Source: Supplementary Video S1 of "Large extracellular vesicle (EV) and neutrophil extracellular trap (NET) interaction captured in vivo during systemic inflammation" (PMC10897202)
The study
The authors use spinning-disk confocal intravital microscopy in live, anaesthetised C57BL/6J mice to study large extracellular vesicles (EVs, counted up to 3 µm) and neutrophil extracellular traps in blood vessels, in healthy animals and in endotoxemia caused by intraperitoneal LPS (1 mg/kg).

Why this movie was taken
It covers the exposed cremaster muscle, a classical vascular bed, in endotoxemic mice and controls. Antibodies were injected through the jugular vein: Ly6G (blue) marks neutrophils (PMNs) and neutrophil-derived EVs, CD49b (red) platelets, CD31/PECAM (green) endothelial cells. Green is not obvious in the last frame. The file opens with a title card, followed by recordings; yellow arrows are the authors' pointers to example EVs. Objective 20x; scale bar 50 µm. Each recording probably lasted about 10-15 min, as stated for the companion videos; frame interval is not given. The text mentions 0, 8 and 12 h after LPS for this tissue; which are shown is unsure.

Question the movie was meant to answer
Are Ly6G-positive vesicle-sized particles seen in cremaster vessels with and without LPS, and where are they and how do they behave?

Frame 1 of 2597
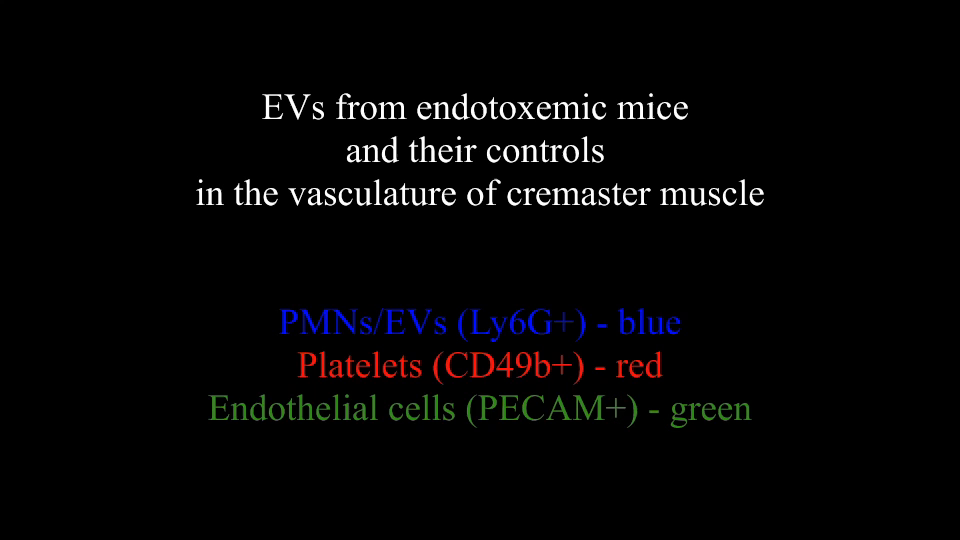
The system is the microcirculation of the mouse cremaster, a thin muscle whose arterioles, capillaries and venules can be imaged in the living animal. Endothelial cells line these vessels and hold their junctions partly through PECAM. Platelets, carrying CD49b (the α2 subunit of a collagen-binding integrin), and neutrophils, carrying the GPI-anchored protein Ly6G, travel in the blood. In work on other preparations, neutrophils roll on selectins in postcapillary venules, arrest through β2 integrins and crawl or emigrate. LPS, sensed through TLR4, activates both endothelium and leukocytes and strengthens these contacts. Activated, crawling or dying neutrophils can also shed pieces of membrane as large vesicles, which would keep Ly6G on their surface.

The experiment asks whether such Ly6G-positive particles occur in control and endotoxemic vessels, and whether they flow freely or stay on the wall, neutrophils or platelets. Ly6G alone reports neutrophil membrane: it cannot show how a particle formed, and a thin slice through a cell or a tether could resemble a vesicle.

No tissue is visible yet; this title card only names the vascular bed, the two conditions and the three markers, so the state of the vessels cannot be judged.

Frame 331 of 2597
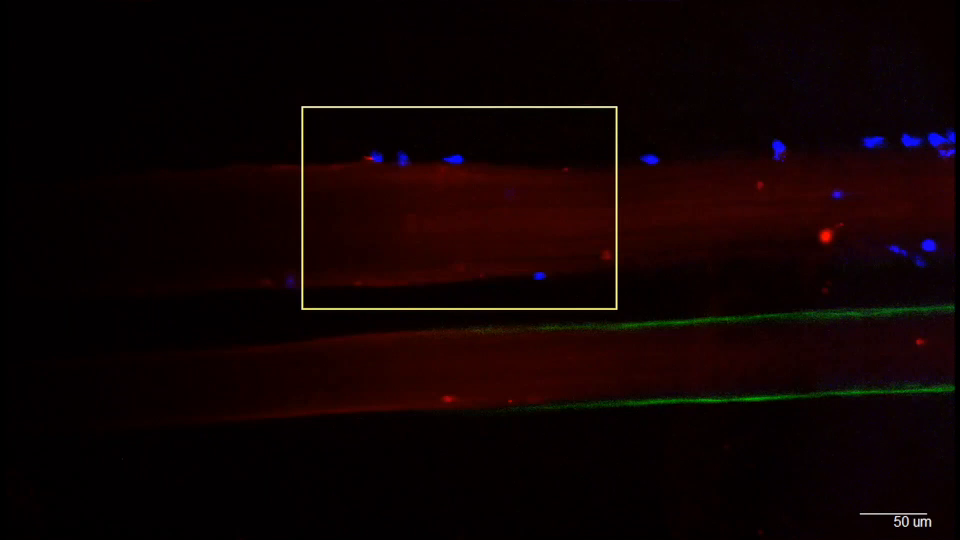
In the unstimulated cremaster, neutrophils are already at the vessel wall before any LPS: this is the healthy 0 h control. Two vessels run side by side, probably a venule and its paired arteriole. Ly6G-positive cells line both edges of the wider vessel (about 85 µm) but are absent from the narrower one, whose wall carries clear PECAM. That fits selectin-supported capture in venules; in other work, exposing the cremaster is itself enough to bring P-selectin to the endothelial surface. One frame cannot separate rolling from arrest.

The faint CD49b haze in both lumens probably comes from platelets streaming too fast to resolve. A few CD49b spots stand out, one touching a neutrophil; the brightest, nearly 10 µm, is too large for one platelet and could be an aggregate or an NK cell, which also carries CD49b.

Most Ly6G objects are cell-sized, so vesicles cannot yet be identified here.

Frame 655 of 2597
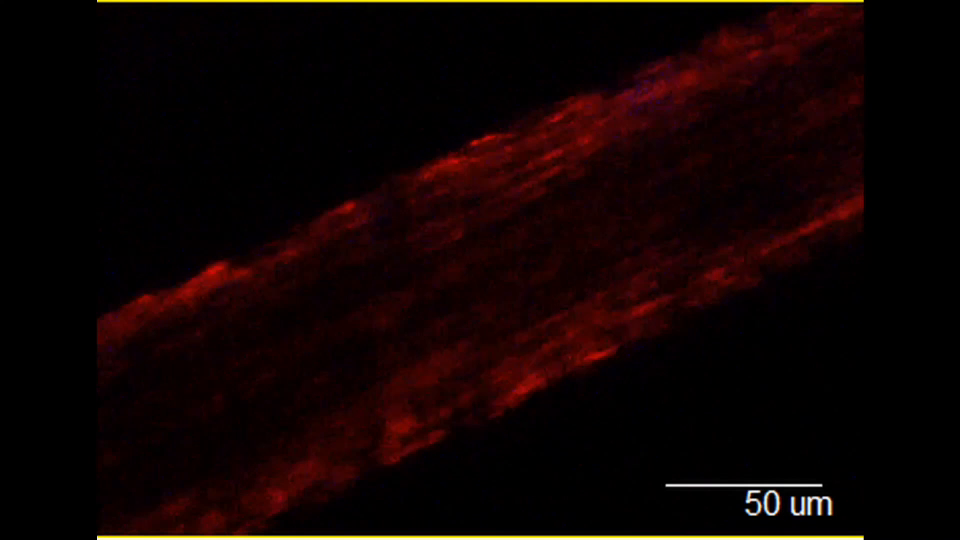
The first control vessel shows firm neutrophil contact. Three Ly6G-positive cells keep roughly their places on one wall while changing outline, as arrested or slowly crawling cells would; late on, another neutrophil arrives along this wall and reaches the group, drawn out as it does so. Near the third cell lie Ly6G specks of about 2 µm, the first vesicle candidates, though a tether or trailing tail could look the same.

In the stream, platelet streaks part around a CD49b-bright spot with a faint Ly6G part only about 3–6 µm across. It stays within a few µm, so it probably holds on the near or far wall. The Ly6G part is smaller than the neighbouring neutrophils, so it may be a large vesicle bound to a platelet, or a neutrophil cut at its edge.

A different field follows, its LPS status unlabelled here. Its wide vessel (about 80 µm) carries CD49b in streaks along the flow axis, densest near the walls. Platelets pushed outward by red cells, or adhering there, would explain this; endothelium can also carry α2 integrin. Neutrophils in the neighbouring vessel barely move, but most on this wall are seen briefly and at changing places, as passing or rolling cells would be.

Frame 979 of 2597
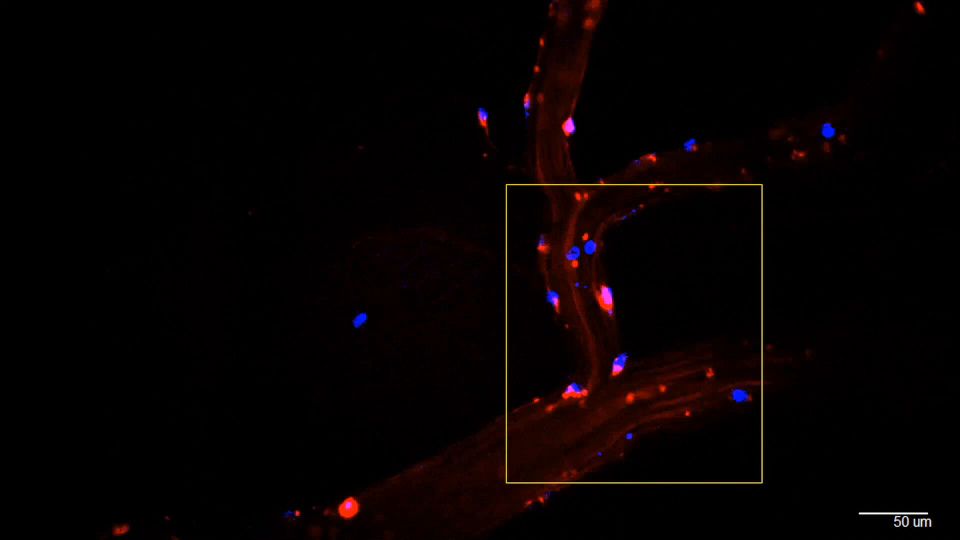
Eight hours into endotoxemia, neutrophils and platelets are holding on to each other at the vessel wall. Because the 8 h label comes only now, the wide CD49b-streaked vessel before it was probably still a control. There the streaks kept changing along the flow axis, as streaming platelets would, while the bright band along both walls and one wall patch stayed, so some CD49b is fixed there. Neutrophils kept appearing on those walls, mostly for a moment.

In the new field two branches join and meet a wider vessel, and a CD49b line runs on from their confluence, as unmixed laminar streams would in converging venules. Several wall neutrophils keep their places and carry CD49b on one side; two near the lower junction gain more. Platelet P-selectin binding neutrophil PSGL-1, then Mac-1 binding GPIb, is the likely link. Two other neutrophils newly appear in the shared segment.

Ly6G specks of roughly 2–4 µm stay in a row along the inner wall of the side branch, fitting tethered vesicles or membrane fragments, though thin neutrophil tails remain possible. Others appear near the two new neutrophils; no shedding is seen.

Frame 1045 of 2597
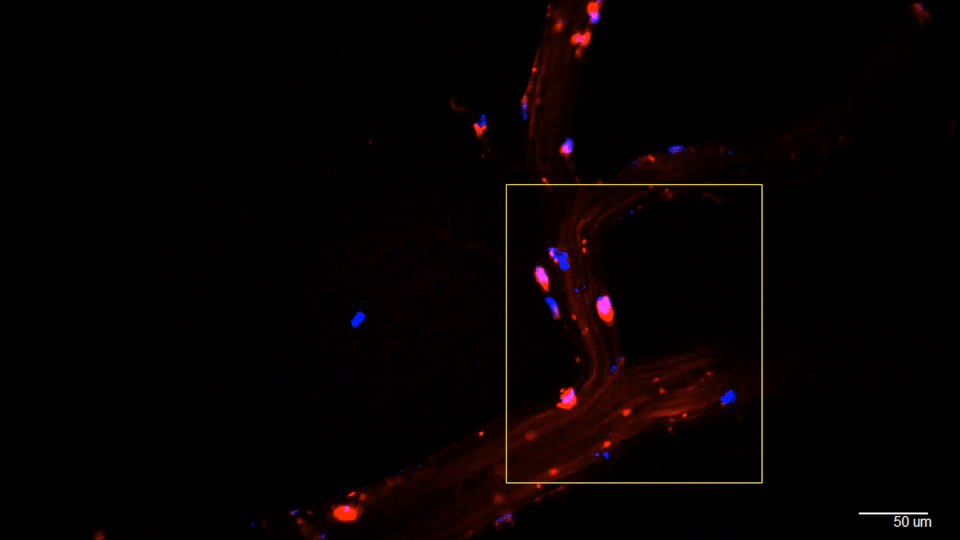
Neutrophils roll through the shared segment past others that hold. One recent arrival stays and goes from rounded to lobed, as integrin adhesion replaces rolling. Its partner rolls on in steps of about 15–50 µm, past the lower junction and around its opposite corner; a round neutrophil from the side branch slows at the confluence and then takes the same route. A wall neutrophil gains a CD49b coat as it starts to move, then advances about 20 µm downstream, consistent with crawling.

The CD49b-bearing neutrophil at the lower junction is whole, then gone, and small Ly6G fragments stay where its upstream tail lay, even after the second rolling cell pauses there. Neighbours stay sharp, so detachment that leaves membrane is likelier than loss of focus. In other work, tethers of rolling neutrophils can snap and leave pieces behind (PMC8230032); the break itself is not seen here.

A round Ly6G particle of about 4–5 µm slides about 20 µm downstream along the far wall of the wide vessel and nearly stops beside smaller fixed specks: a rolling large vesicle, or a neutrophil's edge. Two specks in the shared segment hold while platelets pass. The side-branch row dims along with that branch's CD49b, so focus may explain its fading.

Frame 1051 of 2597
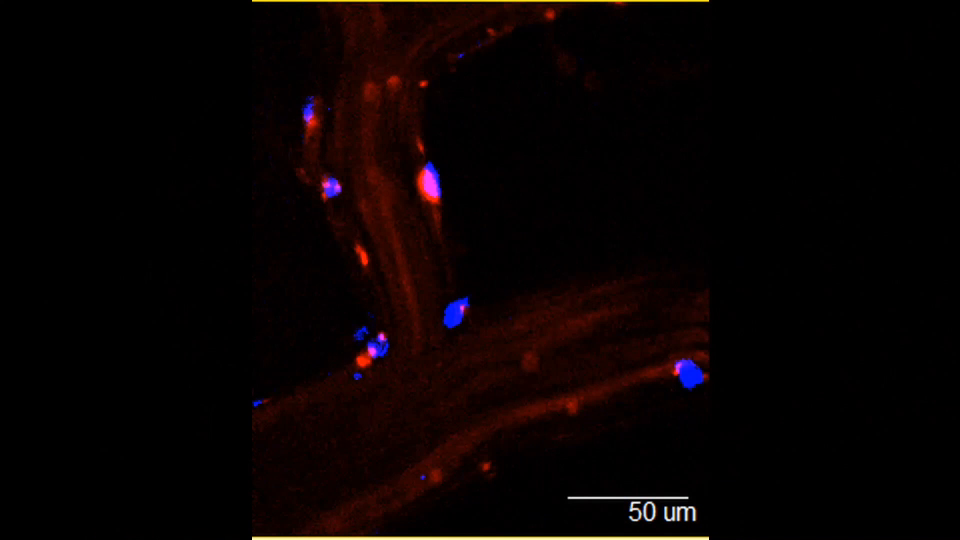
The neutrophils have not moved back upstream. The recording restarts here, enlarged around the two junctions: the neutrophil that later crawls is back about 20 µm upstream and carries little CD49b, so it gained its coat only afterwards. The neutrophil on the facing wall, already coated, lies about 12 µm upstream of its later place, and the neutrophil at the lower junction is whole again. This is therefore an earlier state, seen in more detail, of the events already described.

The intact junction neutrophil is about 10–12 µm across and carries a CD49b spot of roughly 3 µm, about right for one attached platelet. On the opposite corner, a neutrophil holds several CD49b spots, with separate Ly6G patches beside it. These could be shed vesicles, but also parts of one spread cell passing out of the focal plane. The broad CD49b coat of the facing-wall neutrophil suggests several platelets, although its own α2 integrin could contribute.

Isolated Ly6G specks of about 2–3 µm lie below this cluster and in the wider vessel. This single view cannot show whether they flow or adhere.

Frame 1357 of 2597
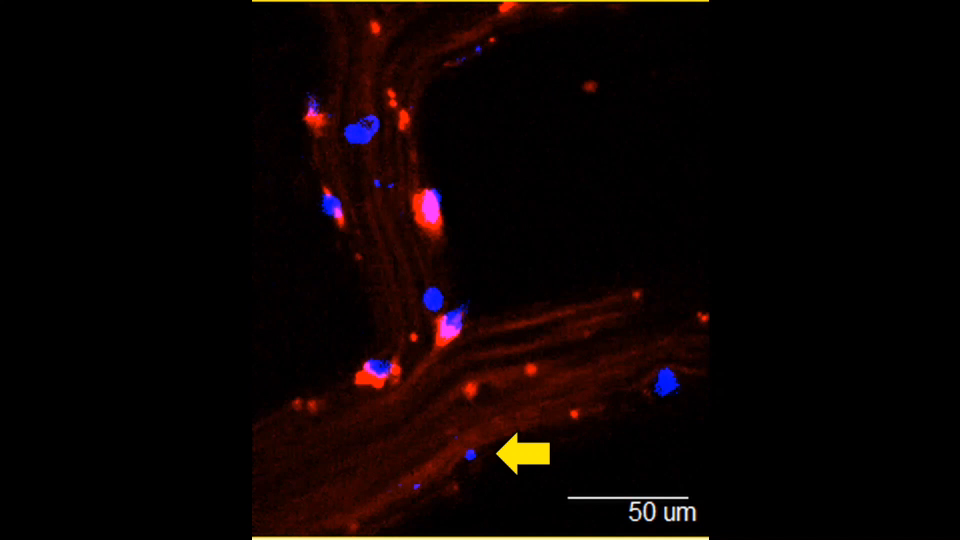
Platelets attach to and leave neutrophils that are already adherent. The cell at the lower junction goes from one CD49b spot to a broad cap, growing with setbacks while the cell barely moves, mostly on the probable downstream side, as if platelets from the stream collect in sheltered flow. The CD49b cluster on the opposite corner cell instead rises and falls repeatedly, so those contacts turn over. The CD49b-coated neutrophil creeps about 10 µm along the wall with its coat, so the pair moves as a unit. A lobed neutrophil has settled in the shared segment; a round one has just reached the junction.

The small Ly6G speck near the far wall of the wide vessel shifts only about 4 µm throughout, so it adheres. The newly arrowed particle, about 4–5 µm with blur, appears late, moves about 11 µm along the same wall and then holds, as a particle captured from flow that rolls and arrests would. It could be a large vesicle or a neutrophil's edge. Two specks downstream of the lobed neutrophil also hold, but no shedding was seen. The patches beside the corner neutrophil disappeared, so they were less stable or left focus.

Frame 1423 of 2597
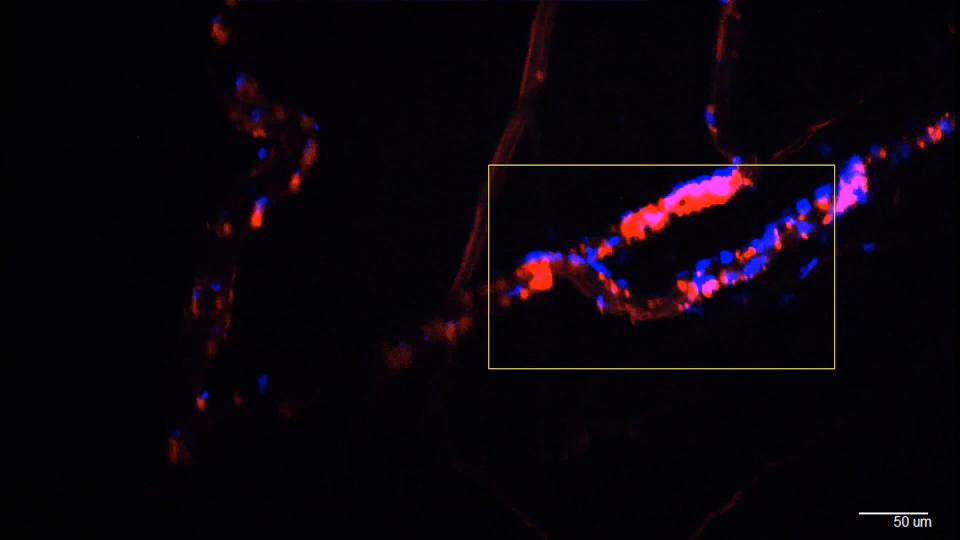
This new field, not yet labelled but probably endotoxemic, shows neutrophils and platelets packed together inside small vessels rather than meeting one by one. One limb of a looped vessel is filled for roughly 100 µm by a CD49b- and Ly6G-rich mass about 20 µm wide that holds its place throughout, as an occlusive thromboinflammatory plug would; flow through it cannot be judged. P-selectin–PSGL-1 and Mac-1–GPIb bridges, perhaps with fibrin or neutrophil DNA, could hold it, but none of these is labelled.

The other limb carries dense wall-bound neutrophils and platelets around a fainter lumen, so it may still be open. A nearby straight vessel carries only weak CD49b, so adhesion is vessel-selective, probably venular. Several Ly6G-positive cells lie just outside the loop and may have emigrated.

Ly6G shifts together relative to CD49b, probably from tissue movement between exposures, so changing overlap is not new binding. Vesicles cannot be separated from cells in this crowd.

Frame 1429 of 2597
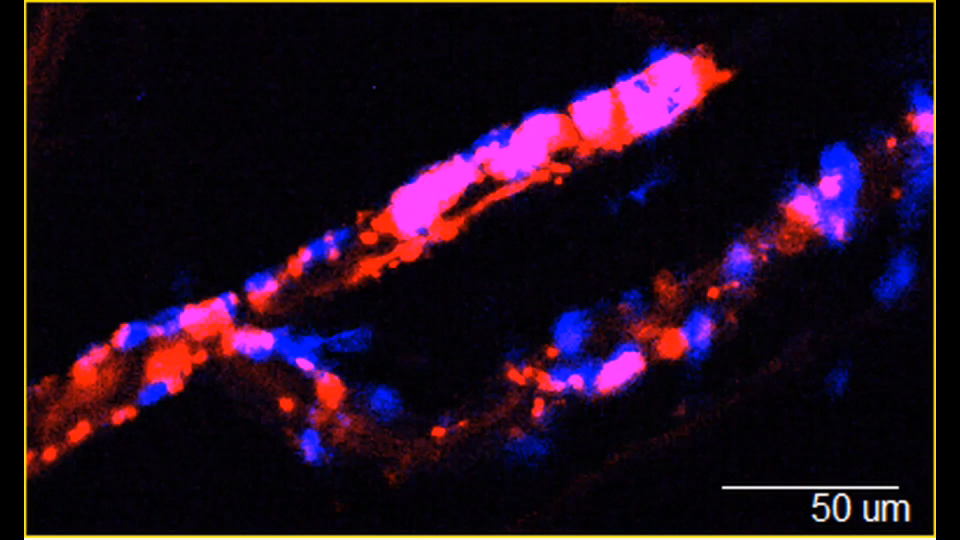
Platelets are probably adding to the thromboinflammatory mass along its side. After an apparent restart in this enlarged view, a CD49b-rich strand roughly 65 µm long appears beside the plug within a few frames, where only scattered spots lay before. Neighbouring neutrophils stay in place and equally sharp, which argues against a general focus shift. Platelets captured onto the opposite wall, or drawn out along the flow, would explain it, although a local tilt of the plug could also bring existing platelets into view.

A narrow unlabelled gap separates strand and plug, so my earlier description of a filled limb was too strong: some lumen may remain, though unlabelled red cells or fibrin could occupy it. The mass itself holds as four Ly6G- and CD49b-rich blocks, each too large for one neutrophil. Saturated signal hides whether the two cell types interlock or merely overlap in depth.

Neutrophils and platelets in the curved limb barely move, while faint Ly6G-positive cells outside keep their places, as emigrated cells might. No Ly6G particle is convincingly a vesicle.

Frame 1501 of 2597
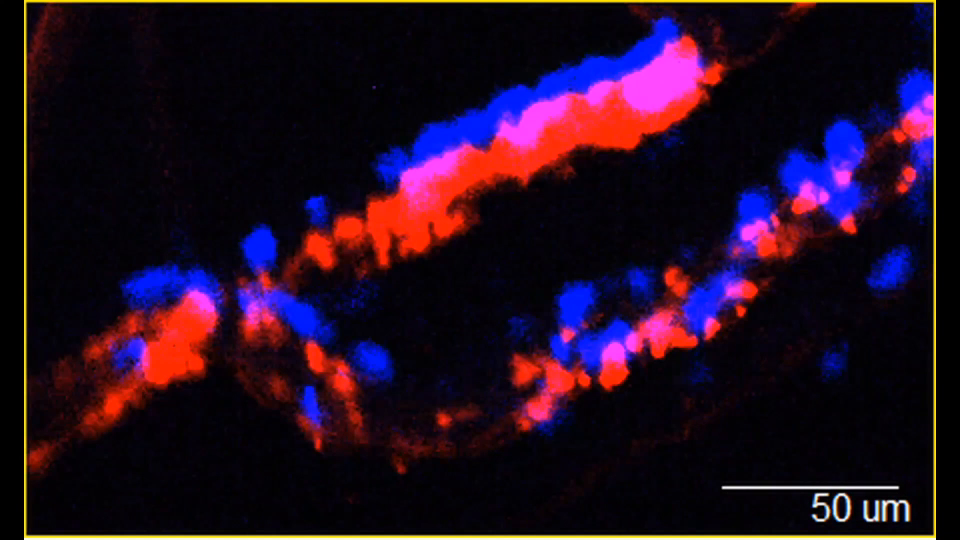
The neutrophil-platelet mass holds its place while its looser platelet edge remodels. The long CD49b strand breaks up almost at once, so I should not have read it as lasting platelet growth; its platelets detached, were pulled into the mass or left focus. A gap then opens between two blocks and closes again, while CD49b fills in along the lumen side of the mass before the last frame. Renewed platelet capture and compaction, perhaps with fibrin contraction, could explain this, as could a slight tilt of the plug.

The curved limb and shared trunk carry a fluctuating CD49b haze between persistent wall-bound neutrophils, which fits platelets streaming through lumens that remain open.

The sudden Ly6G and CD49b layers at the end are not cell sorting: Ly6G is offset the same way across most of the field, as tissue movement between exposures would produce. No Ly6G-positive vesicle or shedding can be identified.

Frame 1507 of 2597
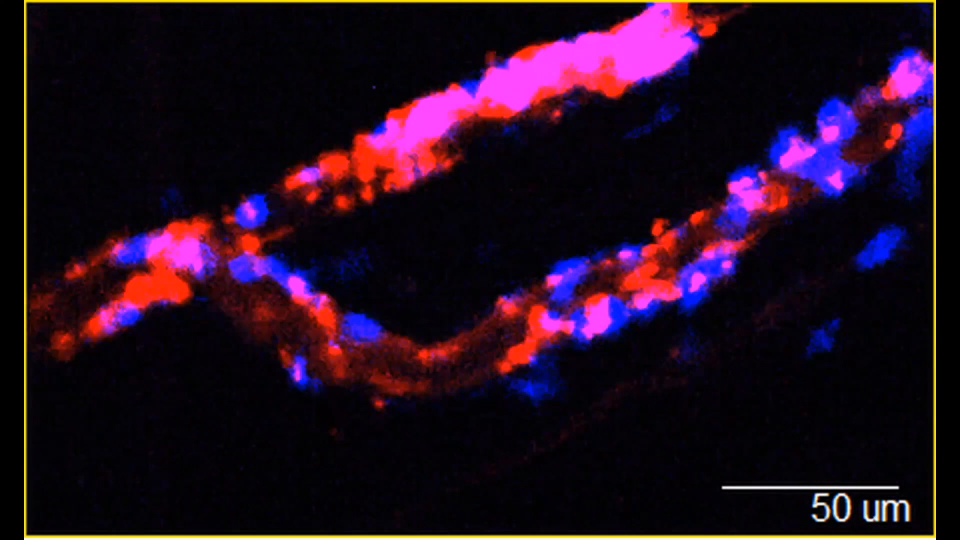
The neutrophil-platelet mass stays together as the tissue moves about 10 µm or more. Once Ly6G and CD49b come back into register, they overlap through most of its width, confirming that the separate layers came from movement between exposures. The lumen-side CD49b growth I attributed to platelet capture and compaction was probably mostly the same effect, because that band is now thinner. The overlap fits platelets coating closely packed neutrophils, though saturation and section depth still prevent proof of direct binding.

The curved limb now shows a continuous, weak CD49b lumen between brighter wall-bound cells. Platelets passing too fast to resolve would produce this haze, supporting a perfused channel about 15 µm wide beside the plugged limb. Neutrophils and platelets crowd both walls beyond the bend but are sparse at the bend itself, so adhesion is patchy, perhaps reflecting local shear or endothelial activation.

Faint Ly6G-positive cells outside the vessel move with the tissue, as emigrated cells would. No distinct vesicle or shedding is evident.

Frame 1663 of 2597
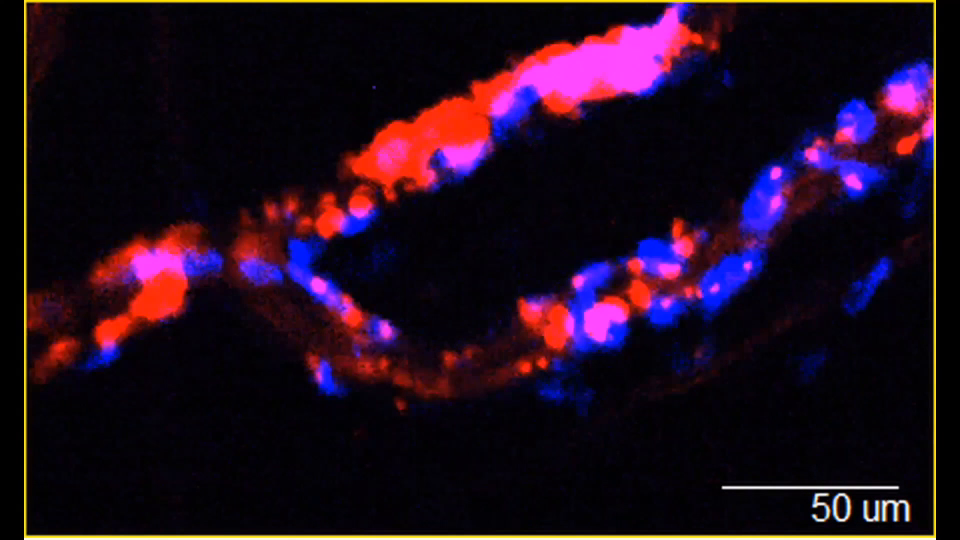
The firm part of the neutrophil-platelet mass holds while its end near the junction is remodelled, as unstable platelet aggregates do when flow pulls on them. A CD49b-rich clump more than 20 µm long forms or swings into view at this end, lies close to the junction, then breaks up, leaving a gap with scattered beads. CD49b meanwhile fills the trunk and then recedes, so fragments probably embolized into it, although none can be followed across and tissue movement blurs part of the sequence.

The mass is less uniform than my last note suggested: its far end keeps strong Ly6G-CD49b overlap, but its nearer block becomes mostly CD49b, with Ly6G reduced to patches. Platelet build-up over neutrophils, or a shifted section and channel offset, could explain this.

In the curved limb, wall platelets thin out while most neutrophils stay, suggesting that platelet contacts are the shorter-lived. Small Ly6G patches remain too crowded to call vesicles.

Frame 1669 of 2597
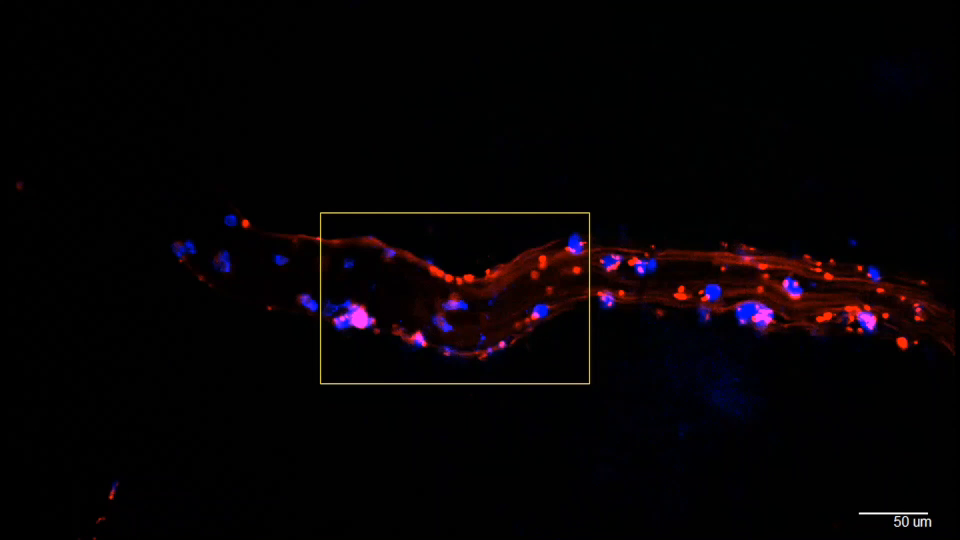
Here neutrophils and platelets meet mainly one by one or in small clusters in a wide vessel, with no plug filling the lumen. This is a new field, so the earlier mass has not dissolved. Its LPS time is unlabelled, so the contrast cannot be read as a time course.

The lumen, roughly 50–70 µm wide, appears open: CD49b forms lengthwise streaks that follow the bend, as platelets carried in laminar streams would, although wall label could contribute. Ly6G-positive cells sit mostly along both walls, suggesting a venule, and several carry CD49b spots, fitting attached platelets. One Ly6G- and CD49b-rich cluster is large enough to contain several cells.

Platelet-sized CD49b spots line the inner side of the bend without matching neutrophils, so some platelets probably bind endothelium directly, perhaps where curvature alters shear.

Ly6G specks of about 2–4 µm near the bend are vesicle candidates, but one view cannot tell flow from adhesion or exclude cell tails.

